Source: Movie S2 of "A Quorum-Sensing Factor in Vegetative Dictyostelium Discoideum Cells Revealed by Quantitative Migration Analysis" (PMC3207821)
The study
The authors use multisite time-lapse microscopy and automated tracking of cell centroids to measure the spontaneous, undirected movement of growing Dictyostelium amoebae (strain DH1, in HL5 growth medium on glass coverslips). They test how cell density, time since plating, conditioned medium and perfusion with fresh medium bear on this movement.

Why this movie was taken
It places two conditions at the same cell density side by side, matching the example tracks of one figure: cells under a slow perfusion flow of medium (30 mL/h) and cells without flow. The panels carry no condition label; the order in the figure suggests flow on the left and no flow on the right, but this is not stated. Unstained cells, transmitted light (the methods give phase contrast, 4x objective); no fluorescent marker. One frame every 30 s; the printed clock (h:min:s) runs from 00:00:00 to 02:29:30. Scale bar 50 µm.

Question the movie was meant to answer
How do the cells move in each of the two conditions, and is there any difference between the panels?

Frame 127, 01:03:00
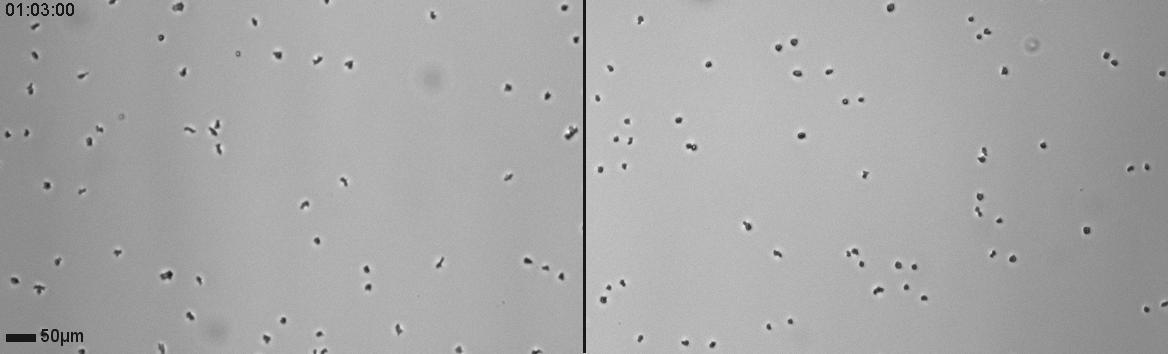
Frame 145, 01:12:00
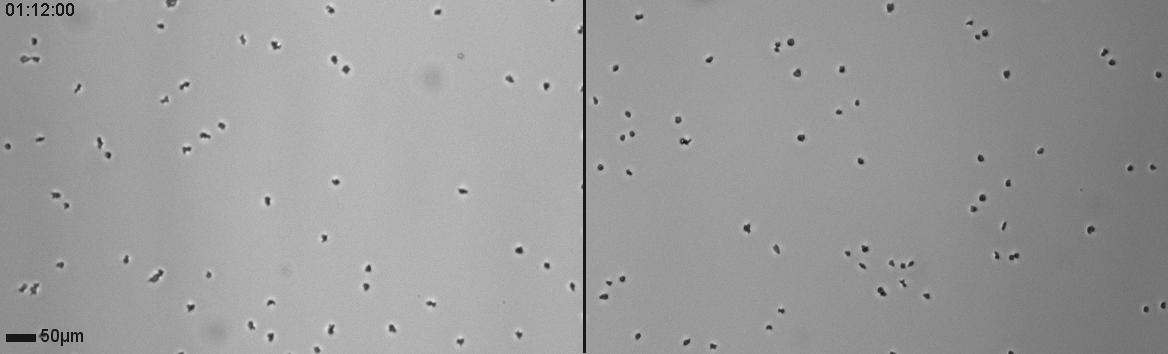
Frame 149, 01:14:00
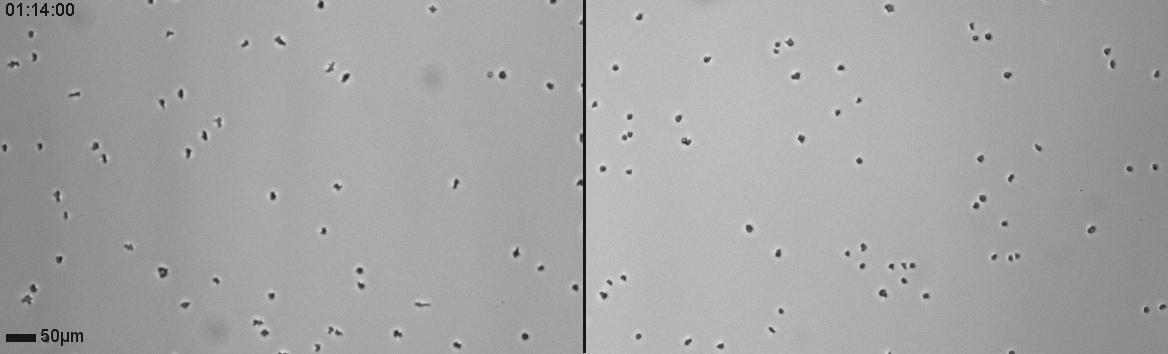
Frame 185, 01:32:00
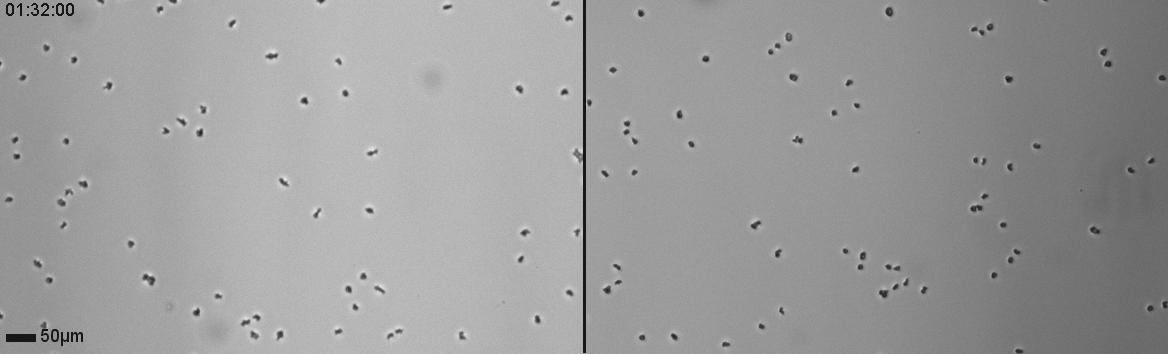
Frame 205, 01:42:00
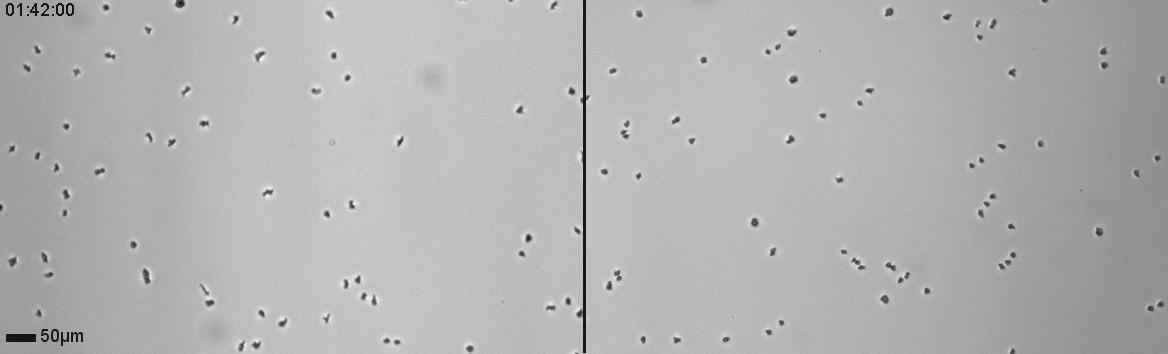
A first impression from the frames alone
Slow cells occasionally jump 18 to 35 µm in one 30 s step, then re-attach. The notes record about eight right-hand cells that were nearly still and then displaced 18 to 35 µm between consecutive frames, while neighbours stayed put. No clear case was followed in the left panel. Crawling in either panel is far slower, so these are probably brief losses of grip. The two early slips went roughly the way loose material had drifted. That the less motile population also slips more suggests the low motility includes weak adhesion, not only unstable fronts. An untested alternative is that slips are cells rounding up before division, which are known to adhere less. Another is that left-hand slips are hidden among fast crawlers.

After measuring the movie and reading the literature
Slow amoebae briefly lose grip and slide
In one field of slow-moving amoebae, seven cells that sat almost still shifted 18 to 36 µm within 30 seconds, nine times in all and mostly the way loose bodies drifted, and then stayed put again, whereas only one such slip was found in the fast-moving field.

What could not be tested comes first: adhesion, the moment of release, and replication. There is one field per condition, a frame every 30 s, and the only other movie is too small to expect a slip.

Dictyostelium amoebae crawl without focal adhesions, so how firmly a growing cell holds the glass may matter for its movement. I detected and linked all cells in both panels. The jumps are real. Right-hand cells normally shift about 1.1 µm per step, with 99% under 6 µm. Nine times, in seven cells, a settled cell appeared 18 to 36 µm away in the next frame and settled there. Neighbours did not move and cell area was unchanged (r = 0.97). One isolated cell slipped three times. Crawling, stage error and swaps with floating cells fit poorly.

Seven of nine slips point within 35 degrees of the drift of two loose bodies, and the lengths resemble one frame of drift. Counting each cell once, the alignment holds (p = 0.007). The simplest reading is that a cell lets go, is carried and holds again. Against this, two slips go sideways, neither body was present during a slip, and the left slip goes about 110 degrees off the left drift seen later. Two pairs in consecutive intervals hint at jolts from the stage, which the paper names as a source of convection.

The first reader found no left case. There is one, about 41 µm, at frame 3. More would have been seen: injected jumps were recovered 98.7% of the time on the left and 98.5% on the right. The contrast is 9 to 1 by event (p = 0.02) but 7 to 1 by cell (p = 0.07). Division is not the cause: five slippers sampled to the end stayed undivided, and the other two were separate cells about 40 minutes before slipping.

Does the slow population adhere less? It is presumably the unperfused one, where secreted factors accumulate, and such factors are said to weaken adhesion. But fluid motion differs between the panels and crawlers renew their contacts, so the link stays untested.

The paper's text and Figs 1-4 do not report slips; a straight segment in Fig. 1C may be one. Published work measures detachment under pascal-scale shear or gliding mutants. What may be new is the spontaneous, reversible slip itself. The decisive test is slip rate in several fields with and without conditioned medium, at 1 to 2 s intervals with interference reflection.

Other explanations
(1) Crawling bursts: about 3%. Right 99th percentile step is 5.9 µm and cells are still before and after.
(2) Swap with a floating cell: under 5%. Areas match and the old site empties in the same frame. One coincidence cannot be excluded.
(3) Stage or tracking error: about 1%. Neighbours hold still.
(4) Division: about 2%. Five slippers (25, 4, 17, 30, 24) were sampled to frames 293-298 and showed no division; 158 and 163 were already separate from their neighbours at frames 150 and 160, 78-80 frames before slipping, so they are not newborn. Pre-slip size and roundness are ordinary. Frames were sampled, not all viewed.
(5) Fluid jolts from the motorised stage as the force: about 40%, compatible with lost grip. Two pairs fall in consecutive intervals, chance p about 0.04; the paper mentions stage-driven convection. Against: most loose cells do not move together.
(6) Pivoting on or recoil from a neighbour: about 10% for a few. Right 228 and left 3 keep their neighbour distance (19>20, 29>31 µm), but cell 30 had no neighbour within 100 µm at its three slips.
(7) Left slips hidden among crawlers: under 5%. Recovery 98.7%.

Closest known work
Nearest opened: PMC3207821 (source, opened): same cells, raises a link from secreted factor to adhesion, does not measure it or report slips.
PMC7982419 (opened, passages): states that quorum-sensing factors inhibit adhesion and motility, citing Cornillon et al. 2008 (not opened); population level.
PMC11592243 (opened, passages and results): DH1-10 detachment under 0.6-2.9 Pa shear, adhesion varies between cells; far larger force, and cells are counted as lost, not as holding on again.
PMC3212573 (opened, passages): adhesion mutants glide faster; tail-attached cells occasionally detach and swim at about 3 µm/min; slips here are far faster.
PMC4172474 (opened, passages): adhesion falls at least 10-fold in early development.
Left as new: spontaneous, reversible slips of seven growing wild-type cells without strong shear, one cell three times. The search was limited.

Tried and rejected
Stage shift (too small); identity swap (areas match); division before or after; hidden left slips (98.7% recovery); neighbour tether as the general cause. My first filter required four earlier frames and gave 8 right, 0 left (p = 0.008); relaxing it added one left and one right event and weakened the contrast. I looked for more right-panel drifting bodies and found none. By hand from the nine lengths, slips add about 0.7 µm² per min to the mean squared displacement, a few percent of the slow curve in Fig. 1D, so the paper's result is not threatened.

